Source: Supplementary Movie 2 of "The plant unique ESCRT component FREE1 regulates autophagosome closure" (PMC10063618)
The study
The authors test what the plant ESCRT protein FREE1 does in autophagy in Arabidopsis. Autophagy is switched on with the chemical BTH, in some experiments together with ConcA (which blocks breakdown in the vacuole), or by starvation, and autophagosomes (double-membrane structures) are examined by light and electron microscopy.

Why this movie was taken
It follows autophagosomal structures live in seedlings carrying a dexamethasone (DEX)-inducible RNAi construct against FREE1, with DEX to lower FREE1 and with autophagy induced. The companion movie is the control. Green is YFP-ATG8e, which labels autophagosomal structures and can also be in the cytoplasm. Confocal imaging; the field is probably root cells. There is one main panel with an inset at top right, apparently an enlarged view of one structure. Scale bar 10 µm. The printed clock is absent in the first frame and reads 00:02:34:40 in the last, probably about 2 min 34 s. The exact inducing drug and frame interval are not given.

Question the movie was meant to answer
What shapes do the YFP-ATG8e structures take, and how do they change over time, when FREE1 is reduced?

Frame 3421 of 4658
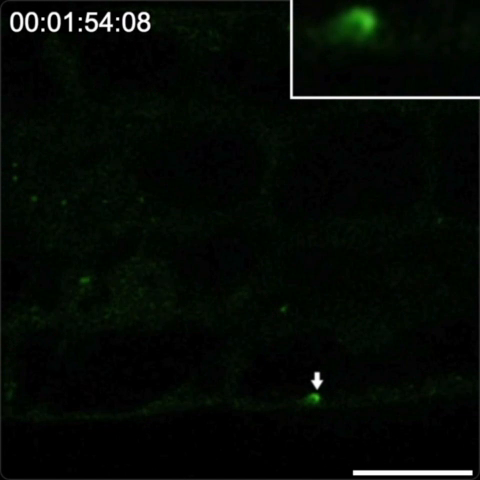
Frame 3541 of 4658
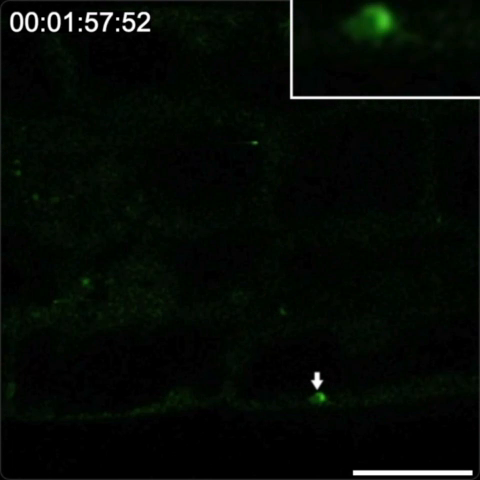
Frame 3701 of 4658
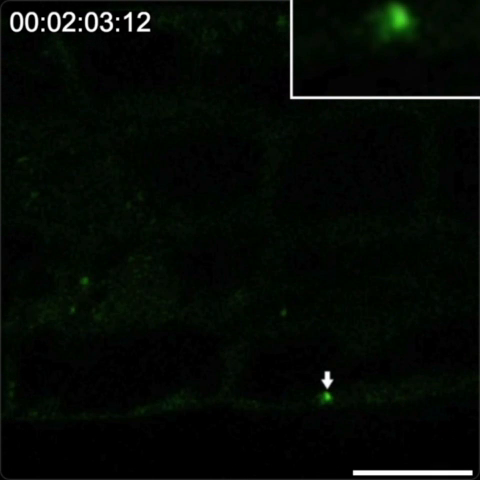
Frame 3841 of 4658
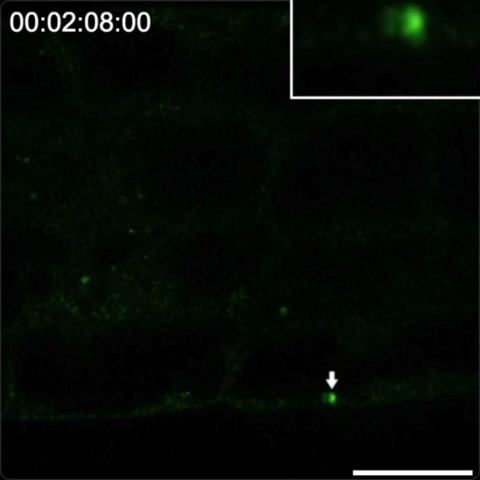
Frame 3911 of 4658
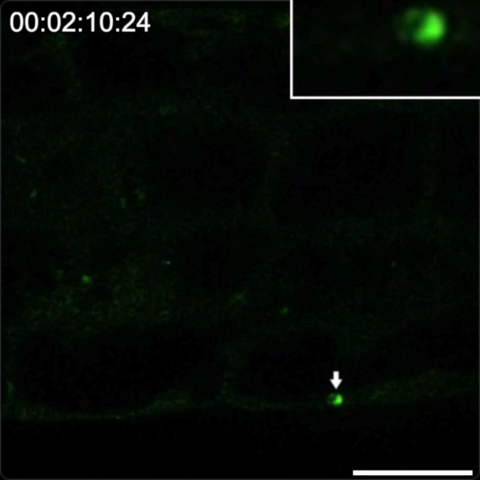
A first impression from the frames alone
The cup appears to roll along the outer cortex like a wheel, with turn and travel roughly matched. Seen: the brightest YFP-ATG8e wall faces the vacuole at 3315, the vacuole/leading side at 3421-3447, the leading side at 3841-3911, the outer wall at 4110-4121, and the outer/trailing side at 4261. It turns in one direction while the cup travels about 2.3-2.6 µm. This is the sense expected for a body rolling on the outer-wall side. Inference: by eye the turn is roughly 180-270 degrees. With a radius of about 0.6 µm, rolling without slipping would give about 1.9-2.8 µm, close to the travel. The notes treated turning and sliding as separate. Coupling would imply contact with the plasma membrane, cortical ER or cytoskeleton, or shear between moving cytoplasm and a fixed cortex. The later 'shapes' would then be successive views of one lasting asymmetric cup and not membrane remodelling. Angles were estimated from a blurred 1 µm object, and tilt out of the plane could imitate a turn.

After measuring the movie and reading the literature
Open autophagosome turns over while sliding along cell edge
In one plant cell with reduced FREE1, the image of one cup-shaped autophagosome turned through about half a circle while it drifted about 2.5 micrometres along the cell's outer edge, but turn and distance did not keep the fixed ratio of a rolling wheel.

This is one cup in one cell of one movie, and three deciding tests could not be run: a z-stack, markers for what moves the cup, and a second cup.

When FREE1 is lowered, ATG8e marks cups that fail to close, and the paper uses the movie for that point. The first reader noticed that the cup turns as it travels along the outer edge of its cell, and proposed that it rolls like a wheel.

The turn is there. Using only unique images and an inset confirmed as a fixed threefold crop, I followed the bright wall in the inset by two measures and the opening by another. The wall passes from the vacuole side, through the leading side, to the outer-wall side; the opening turns about 175 degrees in the same sense. Resting scatter was 9-15 degrees and artificial turns were recovered. A coarser fit in the main panel failed. Fixed structures barely moved during the 2.55 µm journey. Successive views of one lasting asymmetric cup is the best reading of the changing shapes, but it is an inference: signal changes of up to 40 % mean that tilt may contribute, especially late.

The wheel does not hold. A rolling body turns in proportion to its travel. This cup turned slightly forward while slipping backward, then slid 1.9 µm with only about 70 degrees of turn, then turned over 100 degrees in 0.65 µm. When I simulated constant-ratio rolling with the cup's own noise, the difference between early and late slopes was too large in three of three measures; a freely placed break rejected rolling in two of three, and the opening alone did not. Rank correlation with distance is high, but any two steadily rising quantities would give that.

The late turn does match the cup's size, so a slide followed by a roll is possible. I tested whether the cup approached the wall then. Its outline did, by about 0.36 µm, but its fitted ring moved only 0.13 µm and had been closer while at rest. Contact is not shown, and I lowered that case.

Loose carriage with partial turning needs least. What carries the cup is untested; no companion stream was clear.

The control's structure could not be oriented, and the remaining movies are tomograms. Figures 1 and 6 show no movement; Supplementary Fig. 3 was unavailable. Rotation during transport is established for phagosomes, the nearest opened result; what remains new is a single plant autophagosome doing something similar.

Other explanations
Percentages overlap because tilt can accompany any of them.
1. No-slip rolling throughout (about 5 %). FOR: sense of turn, high rank correlation, opening alone does not need a break in the free-break test. AGAINST: r_eff 1.5-1.6 then 0.33-0.36 µm, wrong sign before, null test; the cup centre is 0.9-1.0 µm (ring fit) from the outer edge of the visible cytoplasm, more than its radius, so contact is not shown (edge is blurred).
2. Slide, then roll on the wall (about 10 %). FOR: late r_eff is close to the half-maximum radius; outline-to-edge distance falls 1.13 to 0.77 µm. AGAINST: ring-fit distance falls only 1.03 to 0.90 µm, and the cup was closer still (0.75 µm) at rest at 2500-3100; the outline centre is pulled by the bright wall; 14 images, break chosen after the fact.
3. Out-of-plane tilt or focus change imitating the turn (about 20 % as main cause, more after 4150). FOR: signal 0.60-1.0, more ring-like shape, then fading. AGAINST: wall and gap pass through intermediate angles in one sense. Not excluded without a z-stack.
4. ATG8e or membrane redistribution round a still ring (about 10 %). FOR: ring looks more complete at 4049-4265. AGAINST: gap and bright wall stay roughly opposite while turning.
5. Drift, inset panning, repeated frames (<2 %): excluded by checks.

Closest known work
Nearest: PMC9512794 (opened by keyword) tracked translation and rotation together for single phagosomes holding engineered 1 µm two-colour particles in macrophages, and cites earlier work on motor tug-of-war rotating cargo. Same: rotation of a micrometre-size organelle during transport. Different: animal phagosome and engineered probe. Left as new: one example of in-plane turning of an unclosed plant autophagosome with a native ATG8e asymmetry.
PMC5638882 (opened): position and rotation of nanorod endocytic cargo, and the problem of separating rotation from z movement.
PMC9584626 (opened): time-lapse of ATG8, CFS1 and NBR1 puncta moving in Arabidopsis root epidermis; no orientation in passages read.
PMC10063618 (source, opened): unclosed cups, no rotation in passages read.
PMC7193052 (opened): review of ER contacts in plant autophagy; no rotation in passages read.
Searches showed no direct report in titles or abstracts.

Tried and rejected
Constant rolling ratio (rejected). Wall contact as the trigger of the late turn: not supported by ring-fit distance. Main-panel ring fit: radius hit its bound and angles flipped. First drift registration was contaminated by a moving punctum, redone with clipped averages. First main-panel tracker missed the cup. Second blob in Movie 2 unresolved and lost by the tracker in many frames; Movie 1 ring not orientable. Kymographs for a cytoplasmic stream: none clear, with no positive control.

